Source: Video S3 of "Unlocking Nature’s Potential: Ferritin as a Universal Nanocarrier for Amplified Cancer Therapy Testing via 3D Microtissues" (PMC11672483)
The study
The authors load valproic acid, alone or with doxorubicin, into the protein cage ferritin and test these carriers on 2D monolayers and 3D spheroids of three human cancer cell lines: MCF-7 (breast), C4-2 (prostate) and HT-29 (colon).

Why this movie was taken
It belongs to the characterisation of spheroid culture done before the drug experiments; no drug treatment is described for it. MCF-7 cells were seeded in a custom platform of 20 microwells fixed in a 96-well plate, where they settle and aggregate at the bottom of each microwell. Imaging is bright-field, with no fluorescent marker, so colours and darkness are not reporters. Single panel, one microwell in view. Red labels printed in the frames give the day, from Day 1 to Day 7; the movie has only about 15 distinct images. The seeding number for this spheroid is not stated with the movie (30 to 1000 cells per microwell were tested). No scale is given.

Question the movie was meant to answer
How do the size, shape and appearance of an MCF-7 cell aggregate change, if at all, over a week in culture?

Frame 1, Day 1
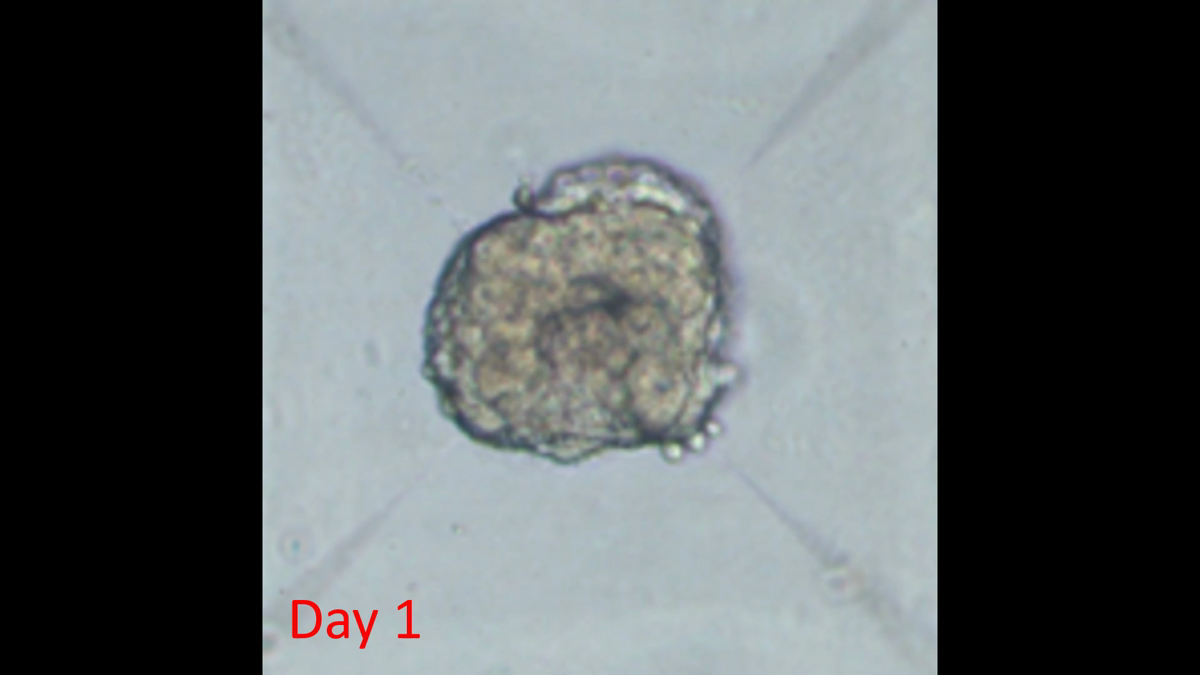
MCF-7 cells are luminal breast cancer cells that keep much of their epithelial character, including E-cadherin. When they settle into a microwell where they hold each other better than the surface, they build a spheroid. In other work, early contacts are strengthened by cadherin junctions, and cortical actomyosin then pulls the cluster tight and rounds it like a liquid drop. Proliferation can enlarge it afterwards, while oxygen and nutrients must diffuse in from the medium. The movie asks how these processes balance over a week without drug: whether the aggregate compacts, grows, smooths or sheds cells.

By Day 1 the cells have already assembled into one cohesive mass at the meeting point of the well walls, with few cells left outside, so most of the gathering is over. Fusion and rounding look incomplete: a thin, translucent sheet of cells arches over one side, separated by a cleft from the thicker body, and grooves divide the interior into lobes, probably smaller clusters or folds still merging. A few round, refractile cells or blebs cling to the margin, either not yet incorporated or dying; bright-field cannot tell which. The darker central crease probably reflects thickness and light scatter at a fold, and is not evidence of a necrotic core.

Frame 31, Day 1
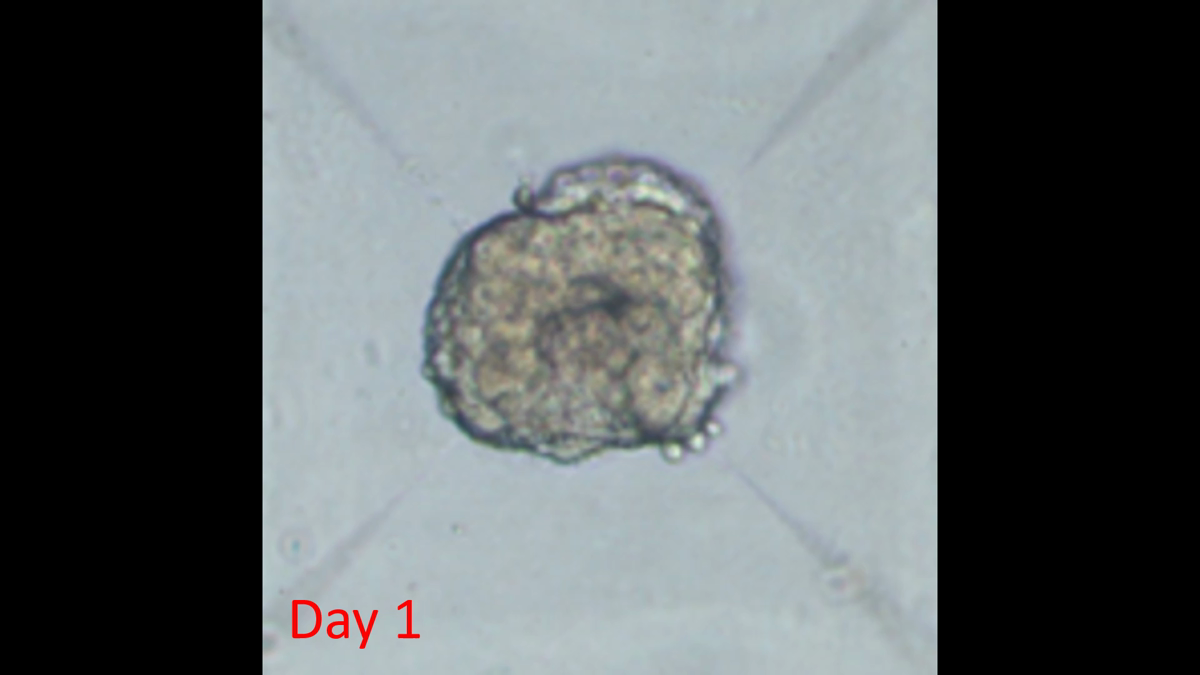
The MCF-7 aggregate shows no change here: the arching sheet and its cleft, the internal grooves and even the small round bodies clinging to the margin all keep exactly the same form and place. Living cells at a spheroid's edge would be expected to shift at least slightly over hours, so this is almost certainly the same Day 1 image held on screen, with no culture time passing. It therefore cannot show that compaction has stopped or that the cleft is stable. Whether the sheet is drawn into the main body, and whether the marginal cells join or detach, can only be judged from a later day.

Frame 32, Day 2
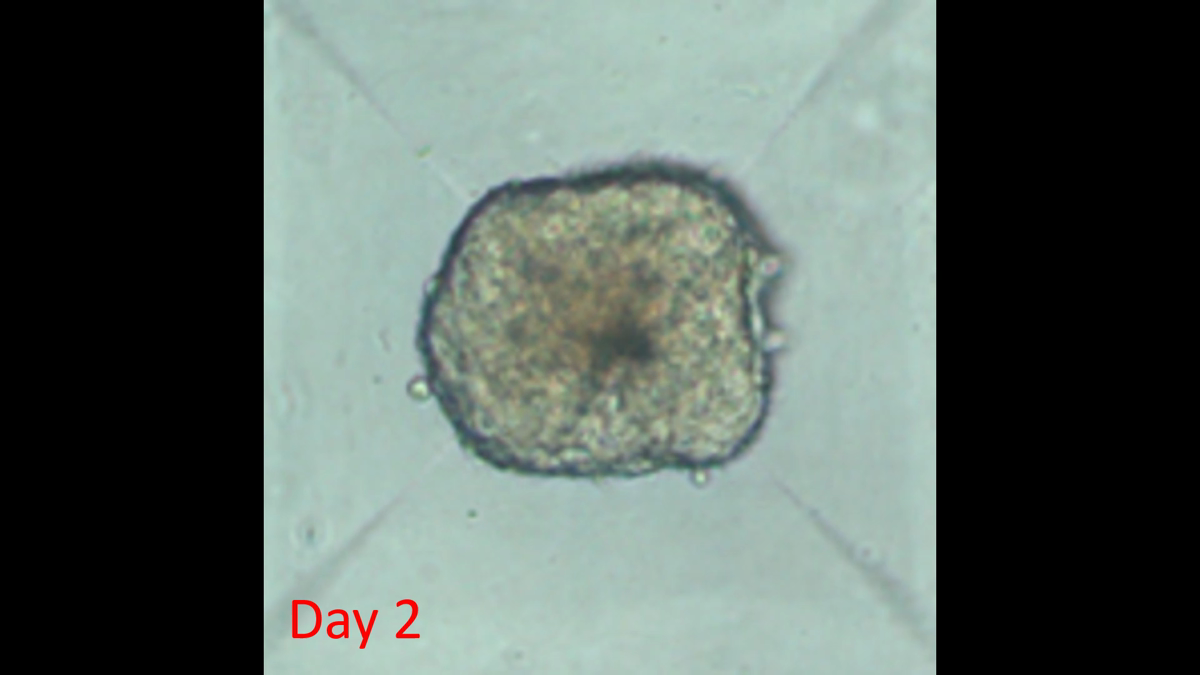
Over this day the MCF-7 cells fused the aggregate into a more continuous tissue: the arching sheet and its cleft are gone, most internal grooves have faded into an even cell texture, and the margin is smoother. Spreading cell-cell adhesion and cortical tension probably closed these gaps, though whether the sheet folded in or was filled behind cannot be seen. A narrow cleft with a thin flap on one flank shows that sealing is unfinished.

The aggregate has not shrunk: its outline covers about a quarter more area, but nearly all of the gain lies along one axis, about 18% longer against 4% across, if magnification is unchanged. Such uneven widening fits tissue spreading or a fold opening out as well as proliferation; in other MCF-7 cultures aggregates did not grow in their first three days (PMC9611733). It is also squarer, its corners pointing along the creases between the well walls, suggesting that the walls mould a tissue still soft enough to deform.

The dark centre, near the former crease, is probably a remaining fold or thicker tissue; dead cells cannot be excluded. Only a few round bodies cling outside, so visible shedding is slight.

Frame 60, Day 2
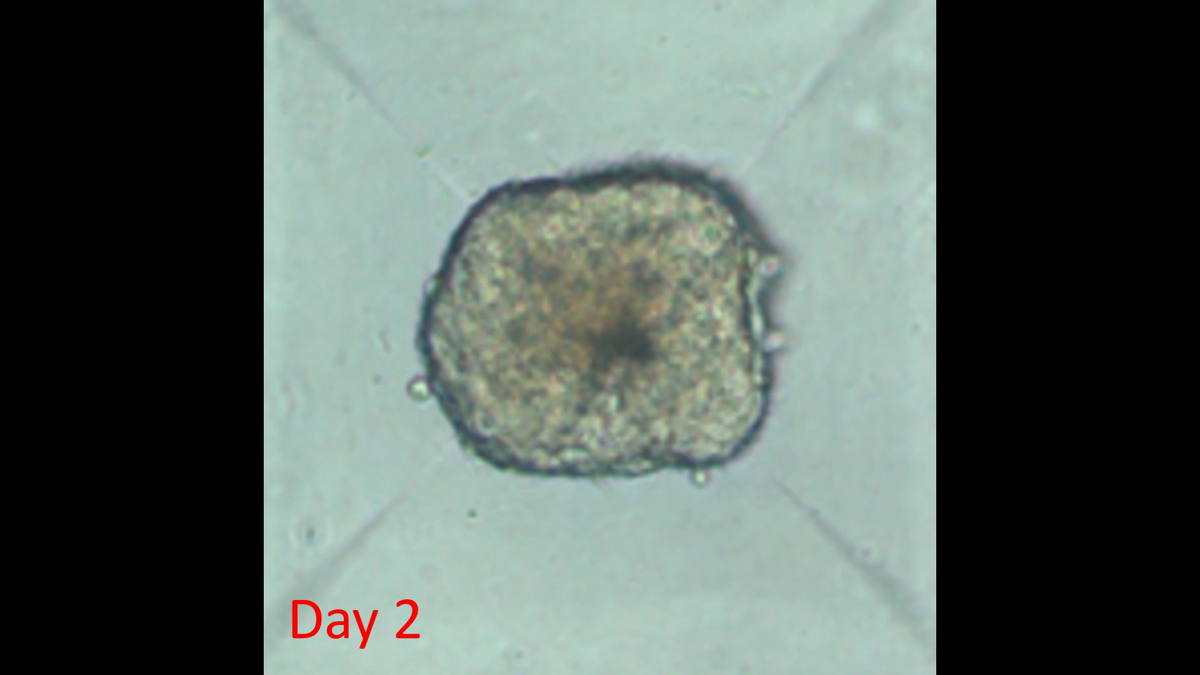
The MCF-7 spheroid shows no change: its squared outline, the dark centre, the narrow cleft with its flap and each round body at the margin keep the same form and place. Even the refractile body resting loosely against the flank has not moved, and neither has the fine debris beside the aggregate, so this is almost certainly the same Day 2 image held on screen, with no culture time passing.

The match therefore says nothing about whether growth has paused, whether the walls keep holding the tissue in this squared form, or whether the clinging bodies are firmly attached. Day 3 can test these points: continued proliferation should widen the aggregate further, surface tension should round its corners and seal the cleft, and a fold at the centre should fade, whereas a dark zone that persists or spreads would fit thicker tissue or accumulating dead cells.

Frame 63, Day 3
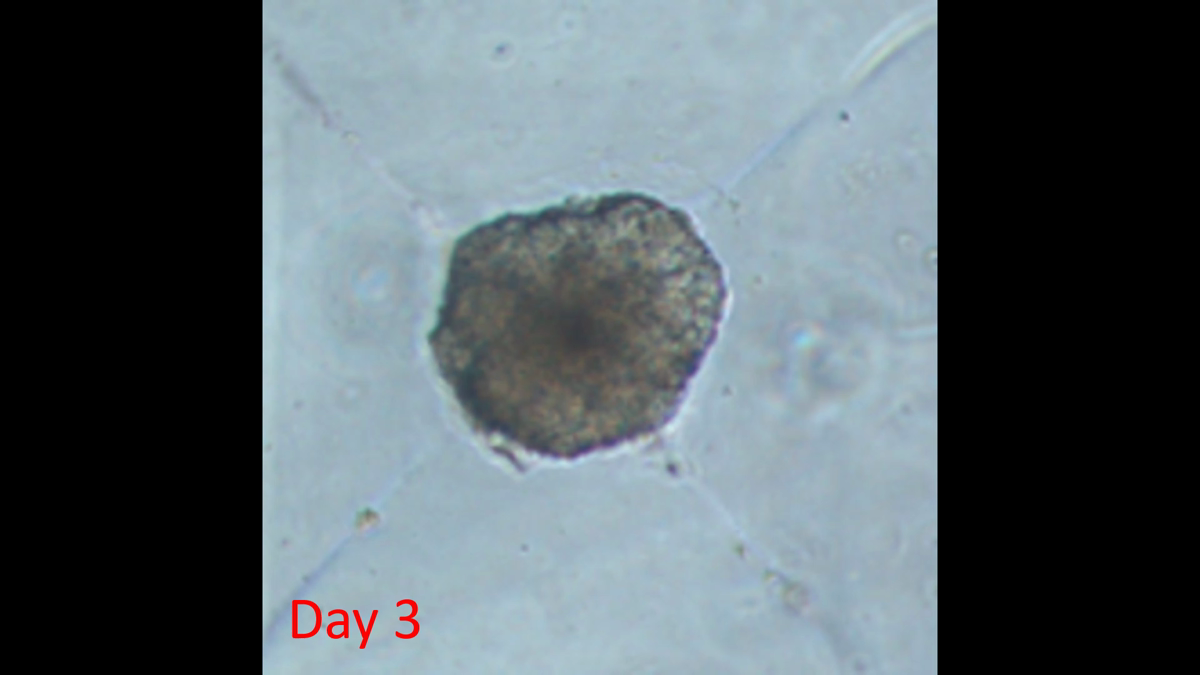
Compaction now outweighs any growth: the MCF-7 aggregate's outline is about 20% narrower on average and covers over a third less area, if magnification is unchanged, and its squared corners have broken into a faceted form that is angular rather than rounder. Cadherin adhesion and cortical actomyosin tension are probably drawing the tissue inward and upward off the walls; a flattened mass could narrow this much without losing volume if it became about 60% taller. In T47D, another luminal breast line, flat aggregates thickened between 24 and 48 hours (PMC6361217). Proliferation may continue underneath, but the widening expected from Day 2 did not occur.

The flanking cleft and flap are gone, and the cells now pack into one dense body. Relative to its background, the tissue blocks more light per unit area by roughly the factor its area fell, as expected if much the same material were gathered into a thicker, tighter mass, though illumination and focus also differ. The central shadow is broader and more diffuse, which favours depth over a single fold but does not establish necrosis.

The marginal round bodies are no longer visible, whether incorporated, detached or washed away. A small flap and scattered bodies in the wall creases suggest slight shedding, apparently too little to explain the shrinkage, although loss at a medium change cannot be excluded.

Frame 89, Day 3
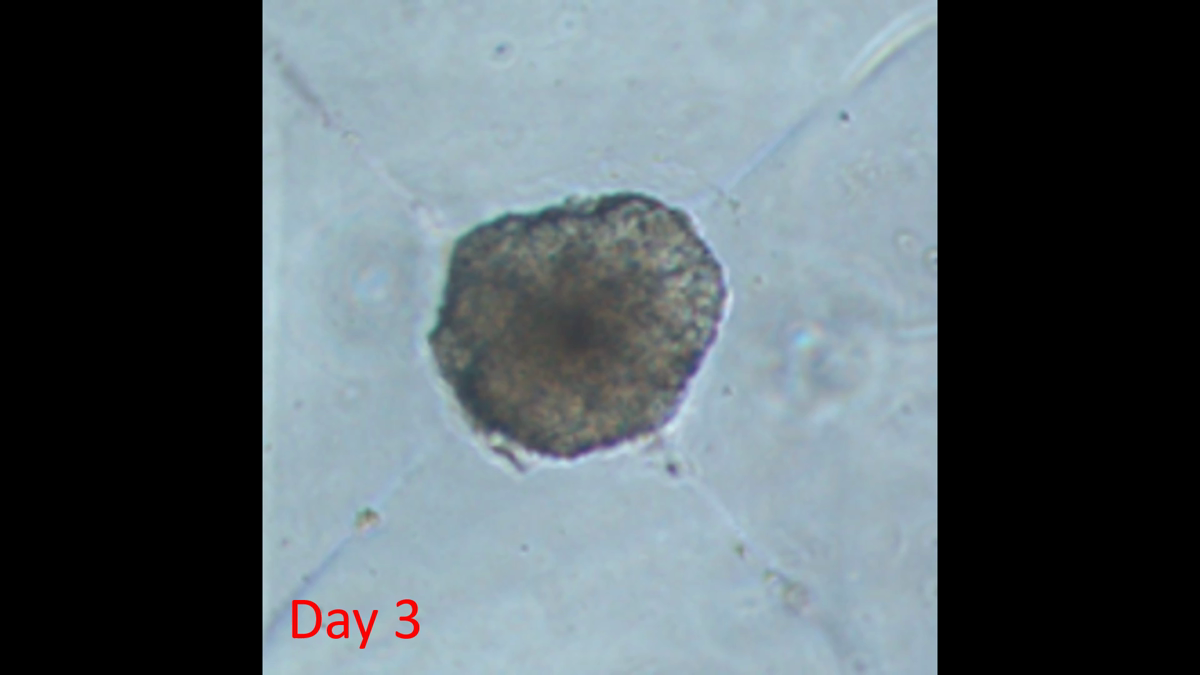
The MCF-7 spheroid shows no change: its faceted outline, the central shadow, the small flap at its lower margin and the loose bodies in the wall creases all match the previous frame. Because even the free bodies and faint debris have not moved, this is almost certainly the same Day 3 image held on screen. It therefore cannot show that compaction has finished or that shedding has stopped.

An image from a later day can separate the two processes. If adhesion and cortical tension are still tightening the tissue, the spheroid should narrow further and lose its remaining facets. If packing is near its limit, continued division should begin to widen it again, since a tightly packed mass can add cells only by expanding. A similar width would be ambiguous, because growth in height is invisible from this view and cell loss could offset division.

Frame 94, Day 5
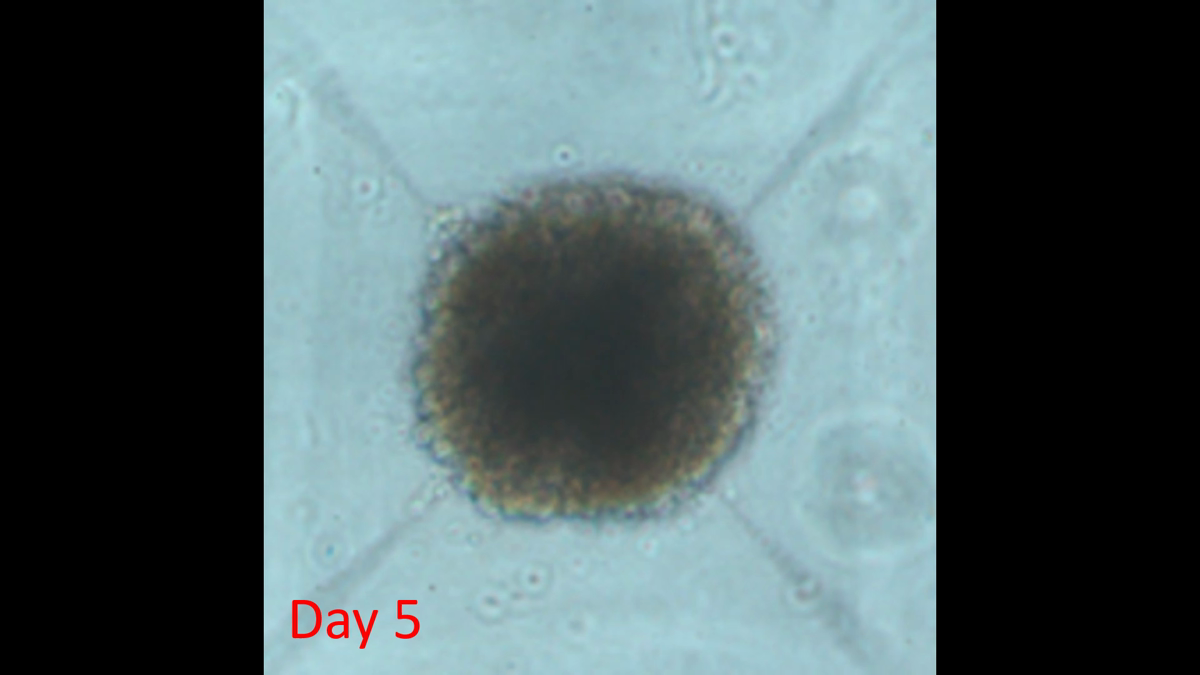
Growth now outweighs compaction: the MCF-7 spheroid is roughly 30% wider in both directions than on Day 3 and covers about 75% more area, if magnification is unchanged. If height rose in proportion, its volume slightly more than doubled, which proliferation over two days could plausibly supply; soft focus blurs the edge, but the dense interior grew in area by about the same factor. In other MCF-7 cultures, too, aggregates stayed the same size for about three days and then grew (PMC9611733). No Day 4 image is shown, so when the tissue turned from narrowing to expanding is unknown.

The facets have given way to a fuller, more even outline, rounder than on either earlier day but with faint corners still toward the wall creases, consistent with surface tension working against confinement by the walls. The spheroid is now nearly opaque except for a paler, granular rim, as expected of thicker, dense tissue crossed by a shorter light path at its edge. In other spheroids, oxygen and nutrient gradients concentrate division near the surface, but this dark centre cannot reveal hypoxia or necrosis.

The Day 3 flap is no longer visible. Small round bodies at the rough margin, clustered at one corner, may be dividing, loosely attached or dying cells.

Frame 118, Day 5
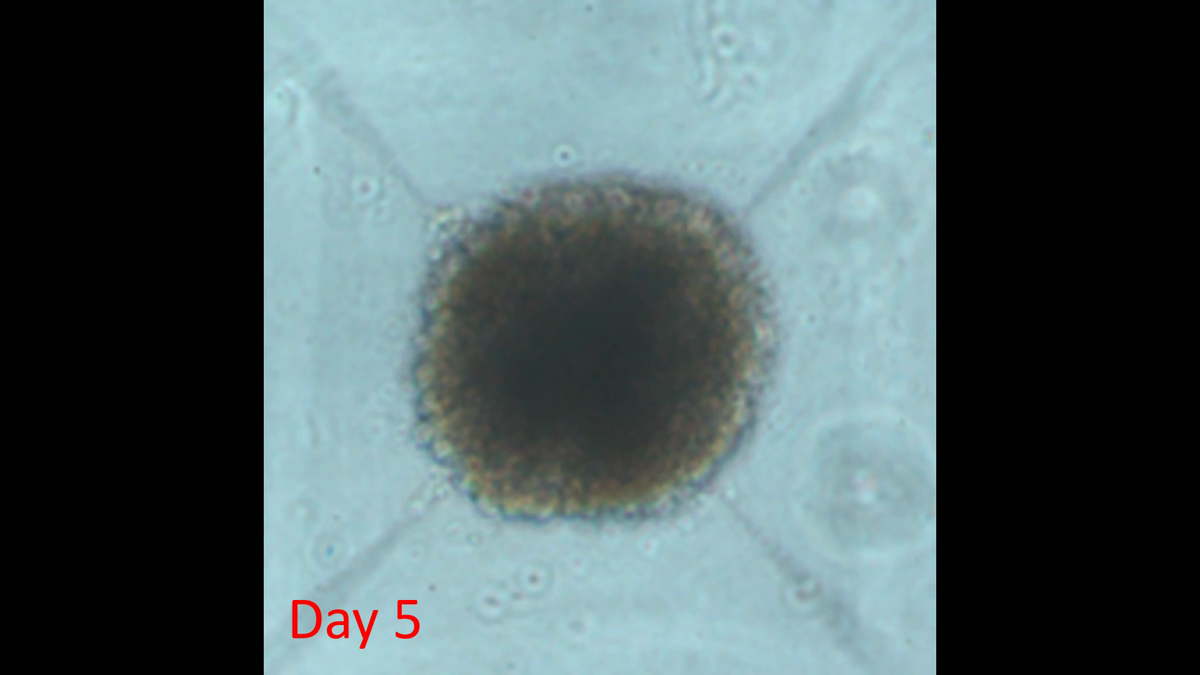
The MCF-7 spheroid shows no change: its rounded-square outline, the granular rim, the round bodies clustered at one corner and the loose bodies in the wall creases all keep the same form and place. Nothing free in the well has moved either, so this is almost certainly the same Day 5 image held on screen, and it cannot show that growth has paused or that the marginal cells are firmly attached.

The next day's image can test the growth reading. If division still outpaces cell loss, the spheroid should widen again, probably more slowly in proportion if dividing cells are confined near the surface, as known in other large spheroids. A stable width could mean balanced division and death, renewed compaction, or upward growth hidden from this view. More loose bodies around a ragged rim would favour shedding.

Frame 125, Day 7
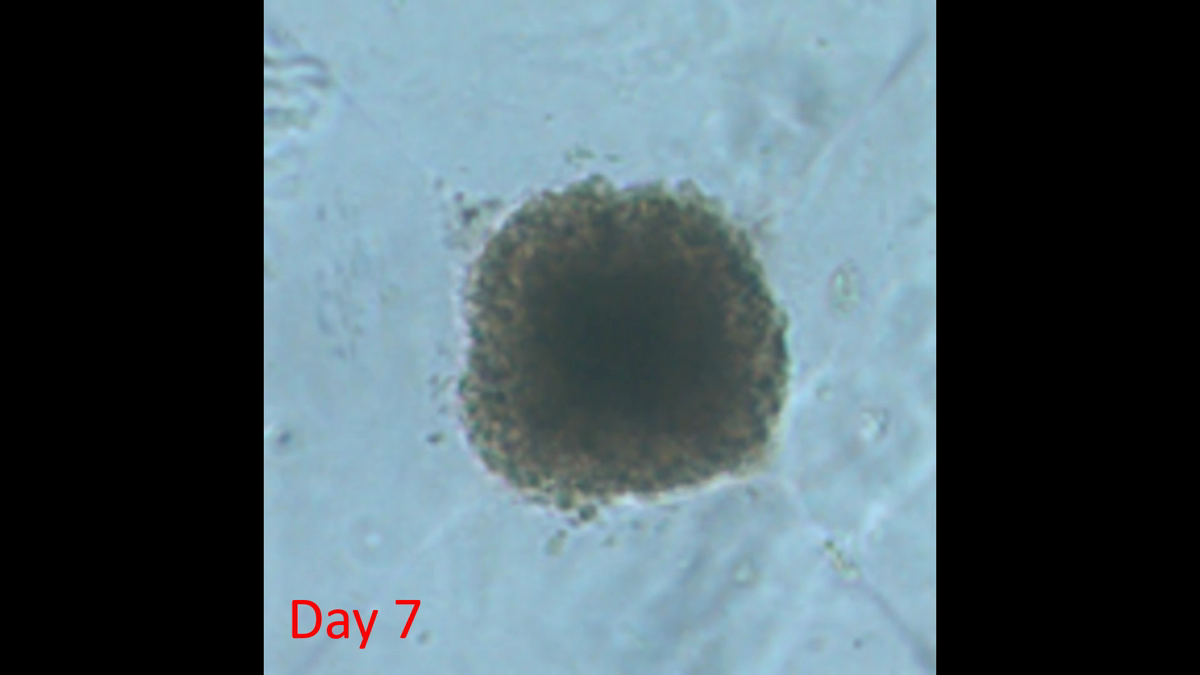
The MCF-7 spheroid has stopped widening: by Day 7 its outline is roughly 10% narrower than on Day 5 and covers nearly a fifth less area, though still wider than on Day 3. Cell loss or renewed compaction probably now matches or exceeds proliferation. Changed focus could contribute, because the blurred Day 5 edge may have exaggerated the earlier width, and hidden growth in height could mask continued division. With no Day 6 image the timing of the turn is unknown.

Small dark bodies now lie just outside the margin, notably near the corner where round bodies clustered on Day 5, and the rim is knobbly. This favours some shedding of dying or loosely attached cells, perhaps left behind as the tissue drew in, but bright-field cannot establish viability.

The main body remains cohesive and is more clearly squared than on Day 5, with one corner pointing into a wall crease, so the walls' imprint persists even as the tissue narrows. Its dark centre is smaller and somewhat less dark, and its granular rim broader, which gives no support to a spreading necrotic core. Renewed compaction alone would be expected to darken the tissue, so the paler centre leans toward cell loss or flattening, although illumination and focus also affect this contrast.

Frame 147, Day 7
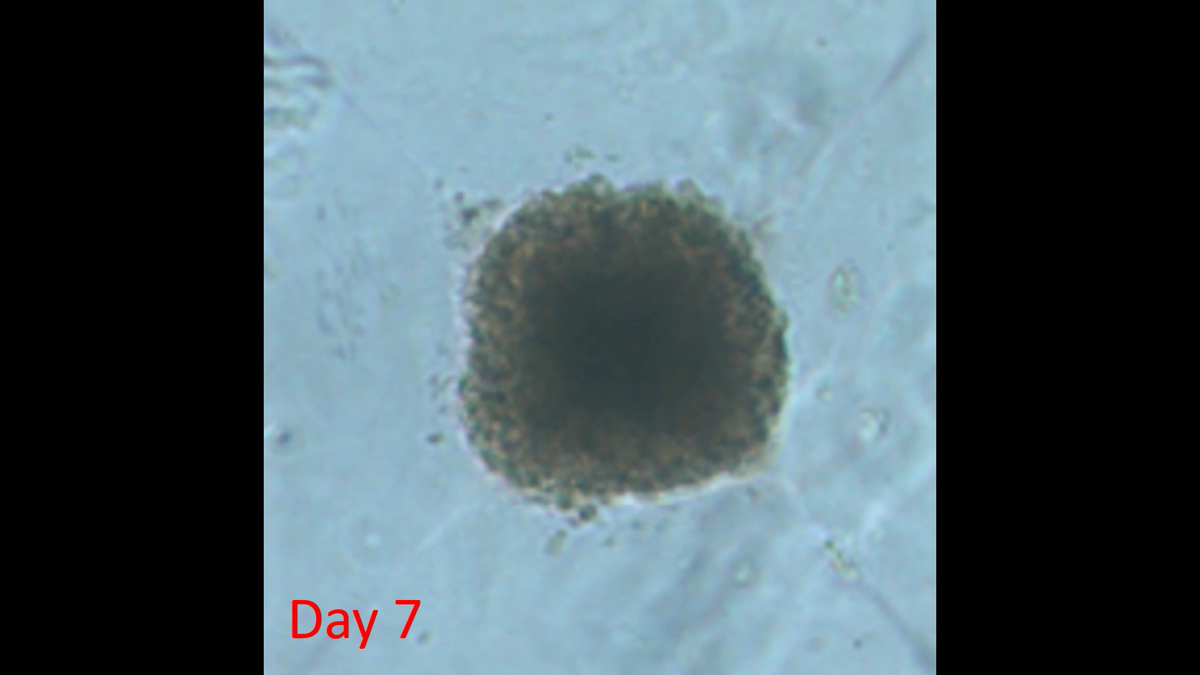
The MCF-7 spheroid shows no change: its squared outline, knobbly rim, dark centre and the small bodies beside the margin and in the wall crease all keep the same form and place. This is almost certainly the same Day 7 image held on screen, so it cannot show that the spheroid has reached a steady size or that shedding has ended.

Over the week, the images shown support early fusion of a lobed, cleft aggregate with widening by Day 2, narrowing by Day 3, widening again by Day 5 and a smaller outline by Day 7. Adhesion and cortical tension probably dominated first, then proliferation, with cell loss or renewed compaction later offsetting growth. The tissue stayed cohesive but never became a smooth sphere. Its corners point along the wall creases, which suggests confinement, but MCF-7 cells grown alone also form loose, irregular spheroids on agarose (PMC11407497), so weak packing may contribute. Without height, viability or division markers, bright-field of one spheroid cannot separate these contributions or reveal a hypoxic or necrotic core.

